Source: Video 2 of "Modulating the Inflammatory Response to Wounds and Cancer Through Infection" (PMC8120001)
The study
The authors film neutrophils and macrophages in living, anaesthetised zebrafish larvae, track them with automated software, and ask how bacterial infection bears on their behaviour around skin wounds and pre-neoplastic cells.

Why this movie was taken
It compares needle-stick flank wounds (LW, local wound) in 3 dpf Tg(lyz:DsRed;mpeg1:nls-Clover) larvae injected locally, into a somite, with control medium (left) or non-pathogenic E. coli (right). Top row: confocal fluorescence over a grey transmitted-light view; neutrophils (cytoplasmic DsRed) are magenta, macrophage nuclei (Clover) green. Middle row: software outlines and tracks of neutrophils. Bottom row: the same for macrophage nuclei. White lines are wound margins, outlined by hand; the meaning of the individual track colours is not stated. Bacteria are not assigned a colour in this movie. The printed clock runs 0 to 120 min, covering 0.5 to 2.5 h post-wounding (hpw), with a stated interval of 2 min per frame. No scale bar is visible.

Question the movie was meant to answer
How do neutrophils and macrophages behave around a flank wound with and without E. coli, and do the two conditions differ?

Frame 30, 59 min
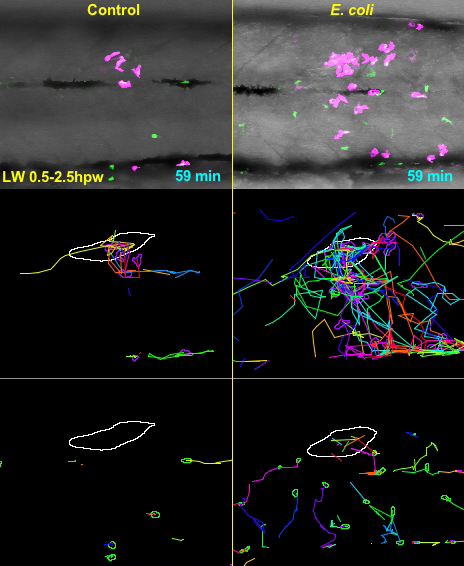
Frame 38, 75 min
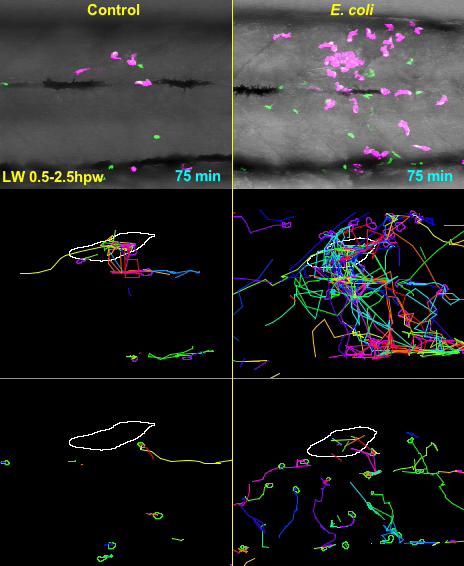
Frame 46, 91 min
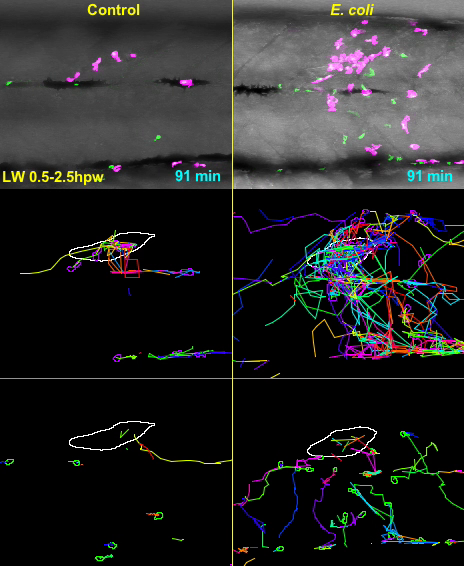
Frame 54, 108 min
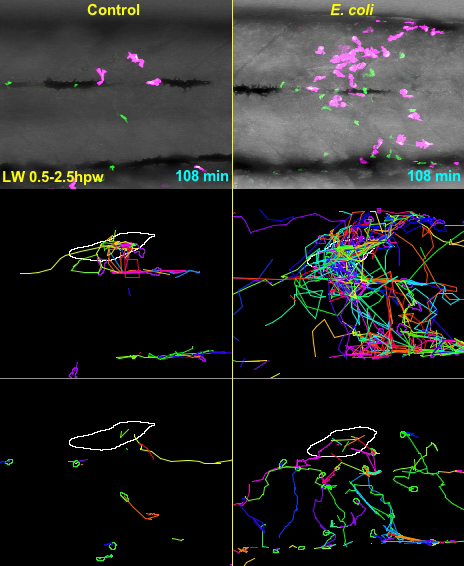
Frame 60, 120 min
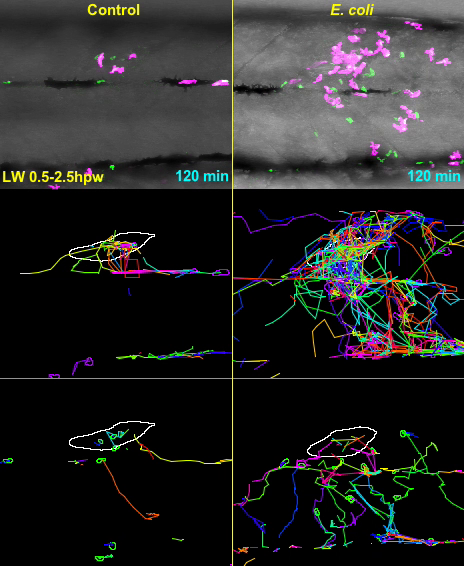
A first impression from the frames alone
Control neutrophils leave the sterile wound soon after macrophage signal arrives, twice. Seen: a macrophage nucleus reaches the wound edge at about 65-67 min. By 75-87 min one neutrophil has slipped ventrally out of the wound and another has moved away along the midline, whereas neutrophils had been gathering up to 59 min. Macrophage signal reappears in the wound from about 110 min, and at 112-116 min a stretched neutrophil streams out and follows an earlier leaver outward, so the wound is briefly at its emptiest. Known: macrophages have been implicated in neutrophil reverse migration at zebrafish wounds. Inference: macrophage arrival may loosen neutrophil retention within minutes. With so few cells, coincidence is a serious alternative, and some neutrophils return.

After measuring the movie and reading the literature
Neutrophil exits do not clearly follow macrophage arrival
In one clean zebrafish skin wound neutrophils slipped in and out throughout, and of four exits that could be followed two happened with no macrophage signal at the wound, so the film gives no good evidence that macrophages send them away.

Neutrophils reach wounds first, and macrophages have been proposed to send them away. The first reader saw this in the sterile control larva, twice. The tests that would settle it (many larvae, a whole-cell macrophage label, macrophage depletion) cannot be run on these files, and one larva with four followed exits would probably miss anything under about a six- to eight-fold effect.

The individual events are largely real. A nucleus reaches the ventral edge by 67-71 min, enters by about 79 min and fades by about 89 min. One neutrophil leaves the anterior end at 73-81 min; another streams out at 110-112 min as faint green returns, and the wound then holds its least neutrophil signal since recruitment.

The ordering is weaker than described. The supposed second leaver of the first episode was already on the midline from 55-57 min. Of four followed exits, two had no macrophage signal at the wound: one probable at 55-57 min, one clear at 89-95 min. Cells also re-entered. The neutrophil closest to the nucleus rejoined the wound, while the first leaver was about 67 um from it.

Counts do not decide it. Followed exits ran 1.8-fold faster with macrophage signal, but with an interval of 0.13 to 25. Sharp area drops went the other way: 2 of 17 windows with signal, 5 of 27 without. Drops matched by a gain outside were about equal (2 of 14 versus 3 of 30 up to 3 of 16 versus 4 of 26; p 0.52-0.71). None of 54 shift-test settings showed an excess. Two measures lean towards the finding: a raw correlation of -0.40 that weakens after detrending, and a negative lagged correlation in the crowded E. coli larva. In Video 1's early wound neutrophils accumulate with macrophage nuclei already nearby, though at 6 dpf visits are longer.

The paper's own plots explain why exits are expected at any time: about 37 neutrophil-wound interactions per control larva in two hours, about 12 min each (Fig 2D, D'). Exits are not related to macrophages in the text, Figs 1-2 or S1-S2. Elsewhere the question was tested with more cells: 65% of neutrophils reverse-migrated after macrophage contact, 71% without (PMC6124908). A review reports fewer departures in macrophage-deficient larvae, so a longer-range macrophage role remains possible.

Seen: exits and re-entries. Untested: cause. Best reading, for this one larva: routine shuttling with coincident timing.

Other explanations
1. Macrophage arrival loosens retention within minutes (the finding). For: 2 of 4 exits near green; nominally higher rate; published macrophage routes. Against: all excess tests null; first leaver about 67 um away; the closest cell rejoined the wound; one exit probably precedes arrival and one falls in a gap; not repeated in Video 1. A rise below about 6-8-fold would probably have been missed. About 8%.
2. Slow decline of wound attraction, with macrophages arriving later by their own kinetics. For: area falls before arrival and does not recover when green fades. Against: short record; cells return. About 10%, and compatible with the best explanation.
3. Depth or pigment loss, not exit. For: the first arrival fades at 24 min and reappears; the 73-min leaver is dim beside a pigment cell. Against: the 93 and 112 min exits are followed at full brightness. Accounts for some area changes only.
4. Unseen macrophage bodies. Only nuclei are labelled, and Methods give about a 30 um radius, so 'no green' may not mean no macrophage. Cannot be excluded; it blunts every test, including those favouring my reading.
5. The late green specks (4-16 px, against about 20-30 px for whole nuclei) may be fragments or a deep nucleus, so the second 'arrival' may not be a new macrophage. Undecided.

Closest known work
Nearest: PMC6124908 (Loynes 2018; opened). Larval zebrafish tail-fin wound, neutrophils tracked before and after macrophage contact: 65% reverse-migrated after contact, 71% without (P = 0.78); proposes soluble PGE2. Same question with more cells and membrane contact; differs in wound type and marker. Nothing beyond it is left as new here except a less powerful flank-wound example.
PMC9686117 (review; opened): reports that macrophages promote reverse migration by contact, 57% versus 35% in irf8 mutants, but that contact is not essential. This points the other way from my reading. I take its ref 36 to be Tauzin 2014; the original could not be opened (id PMC4259815 recalled from memory).
PMC3413999 (Holmes 2012; opened): departure from a tail wound better described by zero-drift diffusion. Population data over hours.
PMC6856356 (Coombs 2019; opened): Cxcr2 drives bidirectional neutrophil motion and dispersal at ventral fin wounds, accumulation peaking 1-2 hpw. Same to-and-fro behaviour; macrophages not mentioned in the passages returned.
PMC12376556 (human wound chip): abstract opening only, not opened.

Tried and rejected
Raw level correlation (-0.40, p = 0.04): weak after detrending and opposite in sign for subsequent change. My own first claim that exits are 'no more frequent' with macrophages: withdrawn, because followed exits are nominally 1.8-fold more frequent and power is low. Automatic mask for the 4-6 hpw wound failed. A small, nearly fixed magenta object at about (133,55), overlapped by the nucleus at 79-81 min, could be a remnant being engulfed or a deep neutrophil; not pursued.

